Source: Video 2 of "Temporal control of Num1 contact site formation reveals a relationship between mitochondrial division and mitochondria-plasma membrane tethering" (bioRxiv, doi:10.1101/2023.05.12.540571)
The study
In budding yeast, the authors split Num1, which anchors mitochondria to the plasma membrane and ER, into two parts that rapamycin joins (RID-Num1), and study contact sites and mitochondrial division.

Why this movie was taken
To compare the engineered system with native Num1. If Video 2, the cells are rapamycin-treated RID-Num1 yeast expressing Dnm1-GFP (green; Dnm1 is the dynamin-related division protein) and matrix-targeted mito-Red (mitochondria, apparently shown in magenta). If Video 1, green is instead the Num1 part lacking its membrane-binding domain (Num1ΔPH-FRB-GFP), and rapamycin medium is flowed in during filming. Both are maximum projections with time points 0.5 min apart. Single panel; no clock or scale bar is visible in the frames supplied.

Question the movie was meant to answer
Where is the green-labelled protein relative to the mitochondria and the cell edge, and does its distribution change over time?

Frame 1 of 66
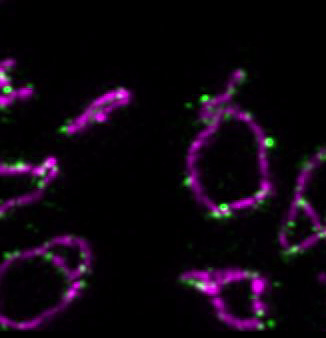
In these budding yeast cells, mitochondria form a branched tubular network under the cell cortex, kept in balance by fusion and division. From other work, Num1 tethers this network to the plasma membrane, and losing it severely impairs mitochondrial division (PMC5766657). The dynamin Dnm1, recruited through Fis1 and Mdv1, assembles into spirals around tubules and cuts them (PMC3534038). RID-Num1 splits the anchor so that rapamycin rejoins it, testing whether restored tethering also supports division.

The network is now mostly long and continuous: matrix mito-Red traces smooth loops that probably follow the unlabelled cell edges, with some branches and clumps. The GFP protein is concentrated in discrete puncta, many on tubules, at bends, junctions or tips, several on the side facing the presumed cortex, and a few apparently free of mitochondria. Bright puncta cluster where the matrix signal thins at one end of the large central loop, a possible constriction, but no division can be read from one frame.

This pattern fits Dnm1, only a subset of whose assemblies sit where tubules will divide (PMC3534038). Num1ΔPH is unlikely: in the study's short rapamycin movie, the GFP starts as a faint haze along the mitochondria and condenses into clusters only later. Because this is a projection, overlap does not prove contact.

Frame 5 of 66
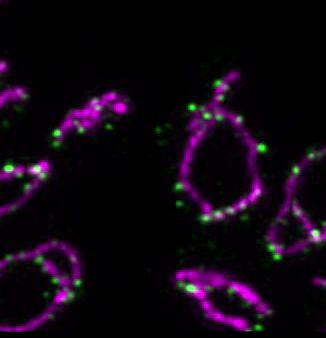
Over one 30-second time point, the mitochondria reshape locally while the network keeps its overall layout. Dnm1-GFP redistributes among sites. On the large central loop, the puncta flanking its two sides persist, as if at stable or anchored sites, whereas the cluster at the thinned corner gives way to a row of puncta along the adjoining tubule, leaving one at the corner itself. The matrix there shows no lasting break, so the suspected constriction has not yielded a clear division.

In the cell below, the rounded swelling and narrow link have become a thick oblique tubule, and the loop now looks open, with a punctum near the gap. Dnm1 scission could do this, but so could tubule movement, especially since part of the loop may lie outside the field. In the neighbouring triangular network, puncta fade at one junction and brighten at another. This mix of persistent and changing puncta fits Dnm1 assemblies that are long-lived at some sites and turn over quickly at others.

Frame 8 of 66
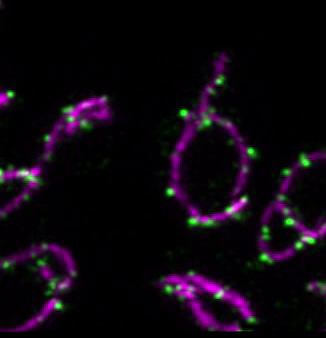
The mitochondria make a new connection here and show two narrowings that stop short of a break. The separate clump in the left cell, whose GFP-tipped end had been approaching a nearby loop, now reaches that loop's corner through a thin, GFP-dotted tubule; before, the space between them held no matrix signal. This looks like extension followed by fusion, though contact alone would look the same. The clump may lie in a bud, with the tubule crossing the bud neck.

In the cell at lower left, the junction of the curved tubule narrows to a faint neck, with a punctum capping the lower side and others opposite. On the large central loop, the lower bend becomes a bright, GFP-tipped stub, with a faint, tapering tubule meeting its side. Dnm1 constriction could produce both, but matrix signal still bridges each site, so neither is a proven cut.

The row of puncta on the loop has resolved into fewer patches, while those flanking it remain in place, suggesting longer-lived or anchored assemblies. The loop's tail lengthens. In the neighbouring network, new puncta appear along tubules.

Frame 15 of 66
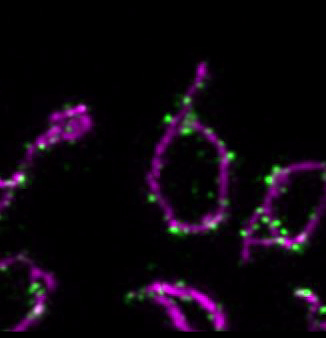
The mitochondria remain connected: both narrowings recover at the next time point. On the large loop, the stub and the tapering tubule form one bend again, and the junction of the curved tubule at lower left refills. Because matrix signal bridged both sites throughout, a thin neck that was never severed is the simplest reading, and Dnm1 gathered there without completing division. The clump in the left cell stays joined to its loop, which strengthens the case for fusion.

Meanwhile, Dnm1-GFP turns over without cutting. A bright punctum on the thick lower tubule disappears while the matrix stays continuous, as expected if many Dnm1 assemblies are non-productive. The puncta flanking the large loop persist, keeping their places as the whole field drifts, so they are probably longer-lived or anchored.

The neighbouring network remodels most: its side loop rounds, then becomes a triangle with a free tip projecting beyond a junction. Branch movement, fusion or scission could each produce this; the tip carries no clear punctum, so Dnm1 cutting isn't established.

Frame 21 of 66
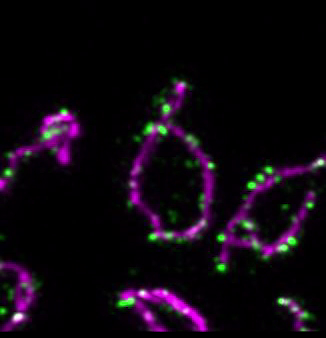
The neighbouring network now gives the strongest candidate for Dnm1-driven division. Its far arm, which nearly closed the loop before, ends in a free tip, and the gap to the upper arm is empty of matrix at two successive time points. The tip does not spring back; it holds its place while the gap stays about as wide. GFP lies just behind that tip and on the opposing tubule, as expected if a split Dnm1 assembly stayed on both sides. Still, the earlier link lay at the field edge, so tubules that only overlapped could have slid apart.

The bare lower tip from the last note has since gained a punctum that stays. Because GFP arrived after the tip existed, it is probably new assembly or relocation there, not a remnant of a cut. A short inner branch, meanwhile, seems to detach and rejoin within about a minute.

On the large loop, the tubule between the left flanking punctum and the lower corner punctum dents inward while both puncta keep their places, as if they pin it to the cortex. The left one dims but is not lost. At the second time point GFP brightens across the whole field, which argues against local recruitment.

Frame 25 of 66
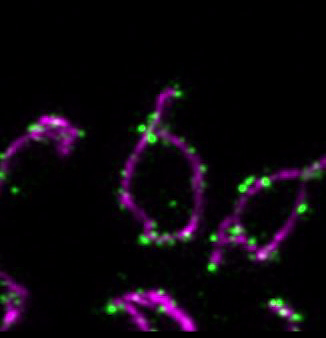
The neighbouring network closes its loop again within what is probably one 30-second step. Its free arm now reaches the upper arm as a thin, tapering tubule, meeting it beside a diffuse GFP patch. The tip may have fused there, or merely touched or overlapped the other tubule in the projection. Either way, my strongest division candidate did not leave two lasting pieces, though a cut followed by rapid refusion remains possible.

GFP assemblies turn over quickly on this same arm: the bright pair near its lower bend gives way to a dim patch, while a punctum farther up is now brighter. By contrast, the punctum capping the lower free tip stays put, so assembly lifetime differs between sites on one mitochondrion.

On the large loop, the matrix along the lower side is now faint and beaded between GFP puncta. This could be Dnm1-driven constriction, but the tubule is not clearly broken. The compact mitochondrial clump in the left cell also unfolds into an arc.

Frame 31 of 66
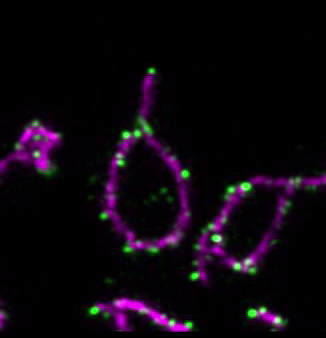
The mitochondria recover from apparent constriction without staying cut. On the large loop, the faint, beaded lower side fills back into a continuous tubule at the next time point and stays whole, while GFP puncta remain along it. If that was Dnm1 constriction, it relaxed or was quickly repaired; shifting matrix signal is also possible. The left flanking punctum, dim for several time points, brightens again at the same place, so that site persisted while its Dnm1 content fell and recovered.

The lower branch of the neighbouring network briefly becomes a short GFP-marked fragment separated by a dark gap, with puncta on both sides, then looks continuous again one time point later. Scission with rapid refusion fits, but so does a thin, stretched bridge. GFP there also splits into several spots and regroups beside the tip.

The network's closed loop persists, which strengthens the case for fusion or stable contact. The large loop's tail straightens and extends, still GFP-tipped. Faint puncta inside the loop, away from visible matrix, may be free Dnm1 assemblies or cortical sites seen in projection.

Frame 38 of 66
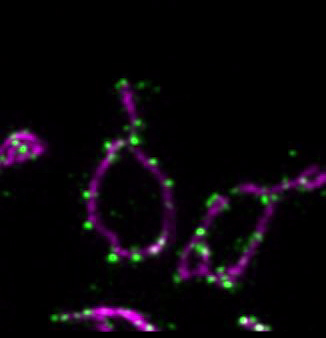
The neighbouring network now shows a division candidate that follows the expected Dnm1 sequence. A bright GFP punctum holds at its upper corner through two time points, then a dark gap opens there. The left arm ends in a hooked tip with an elongated GFP patch along it, and a fainter spot marks the opposing tubule end. An assembly that cut the tubule and split between both ends would look like this. The gap appears at only one time point and earlier breaks closed, so it may still be a thin bridge or refuse.

The opposite corner, where the loop closed earlier, stays joined, so contact persists on one side while the other opens. The lower free tip now borders a small triangular loop, through fusion or a shifted crossing.

On the large loop's tail, the tip loses its bright punctum, then regains weaker GFP, so tip assemblies also turn over. In the cell below, GFP puncta now bead a thin, tapering extension, possibly a stretched or constricted tubule, while the loop's flanking puncta largely persist.

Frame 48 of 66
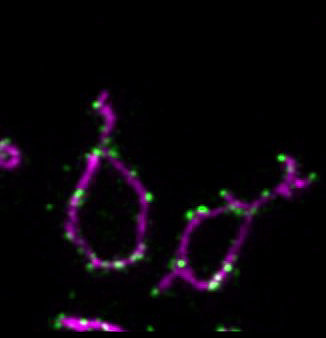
The neighbouring network's cut looks more real, and it now appears to be repaired by joining at a new site. The gap at its upper corner stays empty of matrix for two more time points, so it is open for at least a minute. In the second of these the hooked arm straightens and extends alongside the opposing old end, led by GFP spots, but has not reached the branch. It then meets the side of that branch with solid matrix continuity, while the old end remains as a short, GFP-tipped stub. A stretched bridge should have pulled the original ends back together, so scission followed by tip-to-side fusion fits better, although overlap in the projection could mimic the new junction.

Elsewhere, GFP assembles without cutting. The bright punctum at the base of the large loop's tail lasts several time points, then gives way to smaller spots while the tubule remains connected. The loop's two flanking puncta and the one at its lower corner all keep their places, the left one dim, while others come and go between them.

In the cell below, the beaded extension shortens into a blunt, GFP-marked end, with no clear fragment shed. The small triangular loop collapses into a single free branch, so it may have been only closely apposed or crossing tubules.

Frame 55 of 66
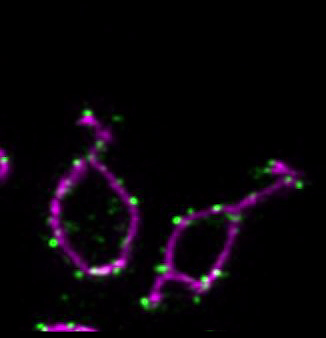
The mitochondria keep the repaired join: the neighbouring network's loop stays closed through about two more time points, while GFP continues to reassemble around it. The GFP-tipped stub is gone, and the upper arm now runs smoothly into the branch. The three-way junction may have slid along and absorbed the stub, or the old ends, seen side by side before, may have merged.

Dnm1 again assembles without obvious cutting. The bright punctum at the lower junction breaks up, and an elongated patch later appears on its outer side while the tubules stay joined. On the large loop, the left flanking punctum, long dim, brightens sharply at its old place, and the right one persists. The lower row becomes elongated GFP along brighter matrix, so the tubule there isn't thinning. The loop's upper left arm narrowly separates from the tail base beside a punctum, but only at the last time point. Faint off-mitochondrial spots inside the loop increase, perhaps free assemblies or puncta on the near or far cortex seen in projection.

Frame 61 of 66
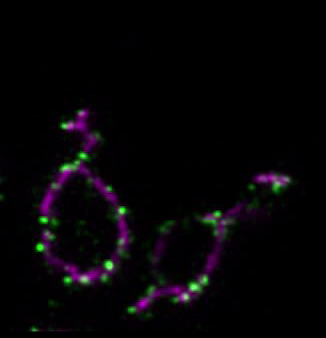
The neighbouring network seems to come apart within one 30-second step, but division is probably not the main cause. At the first new time point its loop is still closed and its outer arm has bent at a GFP punctum. At the next, the left side is faint, the upper side has vanished and the outer arm is left as a separate piece. Matrix mito-Red and the once-bright GFP puncta fade together along the left side, which suggests that this part moved out of the imaged depth. Dnm1 would more likely cut at one site and leave bright tips. A cut in the outer arm remains possible.

The large loop's left side now constricts in stages. It first beads into bright matrix swellings separated by dim necks, with GFP between them, and one neck then fades almost to background beside a bright punctum. This gradual narrowing at Dnm1 sites is what division should look like. On the right side the tubule bows inward but stays peaked at the flanking punctum, as if held there. The loop rejoins its tail base, where an elongated GFP patch now spans the narrow separation, so that gap was not lasting division. A bright punctum newly appears at the lower bend. The tail tip forks, with GFP on both ends.

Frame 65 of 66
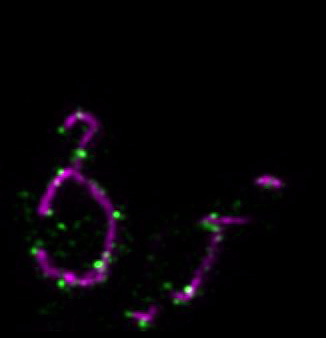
The large loop now shows one of the movie's clearest division candidates, at the site that had thinned between GFP puncta. Within one 30-second step, the narrow break on its left side opens into a wide gap. Both ends are blunt and matrix-bright and the space between holds almost no signal, unlike the neighbouring network's gradual fade, so a cut fits better than loss from the imaged depth. The upper end hardly moves; the gap opens mainly because the lower side gives way and the short matrix bead in the thinned stretch is gone, perhaps retracted.

GFP sits beside the upper end. The punctum capping the lower end is the left flanking one, in place since the first frame, so it is not simply a remnant of the cut. The new end may have recoiled as far as this site and been held there, as an anchor would do. Earlier gaps closed, so this one needs to persist, and the loop remains connected through its other side.

The neighbouring network fragments further. Its faint left side disappears, and the lower branch becomes a separate, GFP-marked piece; scission is possible there, but loss from the imaged depth still explains the missing side better. The puncta on the loop's right side and lower bend persist. Off-mitochondrial spots inside the loop are numerous, perhaps free assemblies or cortical sites seen in projection. The tail's fork is now a single hook, so it was probably a bend.

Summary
Yeast mitochondria form a cortical tubular network shaped by fusion, division and anchoring. From other work, Num1 tethers this network and Dnm1 spirals cut it; RID-Num1 tests whether restored tethering supports division. The movie's 20 time points span about 9.5 min. Dnm1-GFP formed puncta on sides, bends, junctions and tips throughout, and most did not visibly cut. By 1 min a separate clump had joined a nearby loop and it stayed joined, probably by fusion. Two narrowings at 1 min (frame 8) kept a thin matrix bridge and recovered by 1.5 min. The neighbouring network opened and reclosed its loop at 2.5-3.5 min (frames 21-25). A GFP-marked corner parted at 5.5 min, stayed open through 6.5 min and was joined again by 7 min (frames 38-48), the best cut-and-refusion sequence. By 9 min that network lost its left side, more likely from the imaged depth than by cutting. From 8.5 to 9.5 min the large loop beaded, thinned and opened between blunt ends, probably by division, but the movie ends before persistence can be judged.

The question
The movie answers this largely. Dnm1-GFP lies mainly in puncta on or beside mitochondria from frame 1 onward. On the large loop, about three quarters of the bright puncta sit on the outer, presumably cortical side of the tubule, on all sides of the loop, so this is not a colour offset. Cell edges are unlabelled, and projection overlap does not prove contact. The overall pattern does not change, but individual puncta do: some sites stay occupied throughout while others appear and fade. Off-mitochondrial spots inside the loop vary and are strongest late (frames 55 and 65). The protein is taken as Dnm1 because the study's other movie has nine time points, matching the 4-min Num1ΔPH film, and its GFP starts diffuse and condenses into clusters; here puncta are present from the start. Without a native-Num1 panel, the two systems cannot be compared.

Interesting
1. Three sites on the large loop, on its right side, left side and lower corner, carry a punctum at every one of the 20 time points, all mostly on the outer side. The left one dims and recovers in place. The tubule dents inward between two of them (frames 18-21), and the late cut end stops at the left one (frame 65). They could be Dnm1 held at Num1 tethers; Dnm1 puncta oriented to the cortex by Caf4 have also been proposed to anchor mitochondria (PMC3534038). Persistence is fairly sure, the cause a guess. Image Num1, Dnm1 and a plasma-membrane marker together, with and without rapamycin and Caf4.

2. Gaps closed within about half a minute to a minute and a half, so fusion may hide much of the division. Moderately sure of reclosure, unsure of true cuts. Test with faster three-dimensional imaging, an outer-membrane marker, matrix photoactivation and loss of the fusion protein Fzo1.

3. GFP reached an initially bare tip (frames 15-21) and later split and regrouped there (frame 31), so tip puncta need not be remnants of cuts. Tips may favour assembly, perhaps through curvature or Fis1-Mdv1. Moderately sure. Follow new tips with labelled Mdv1, and photobleach tip puncta to measure exchange.

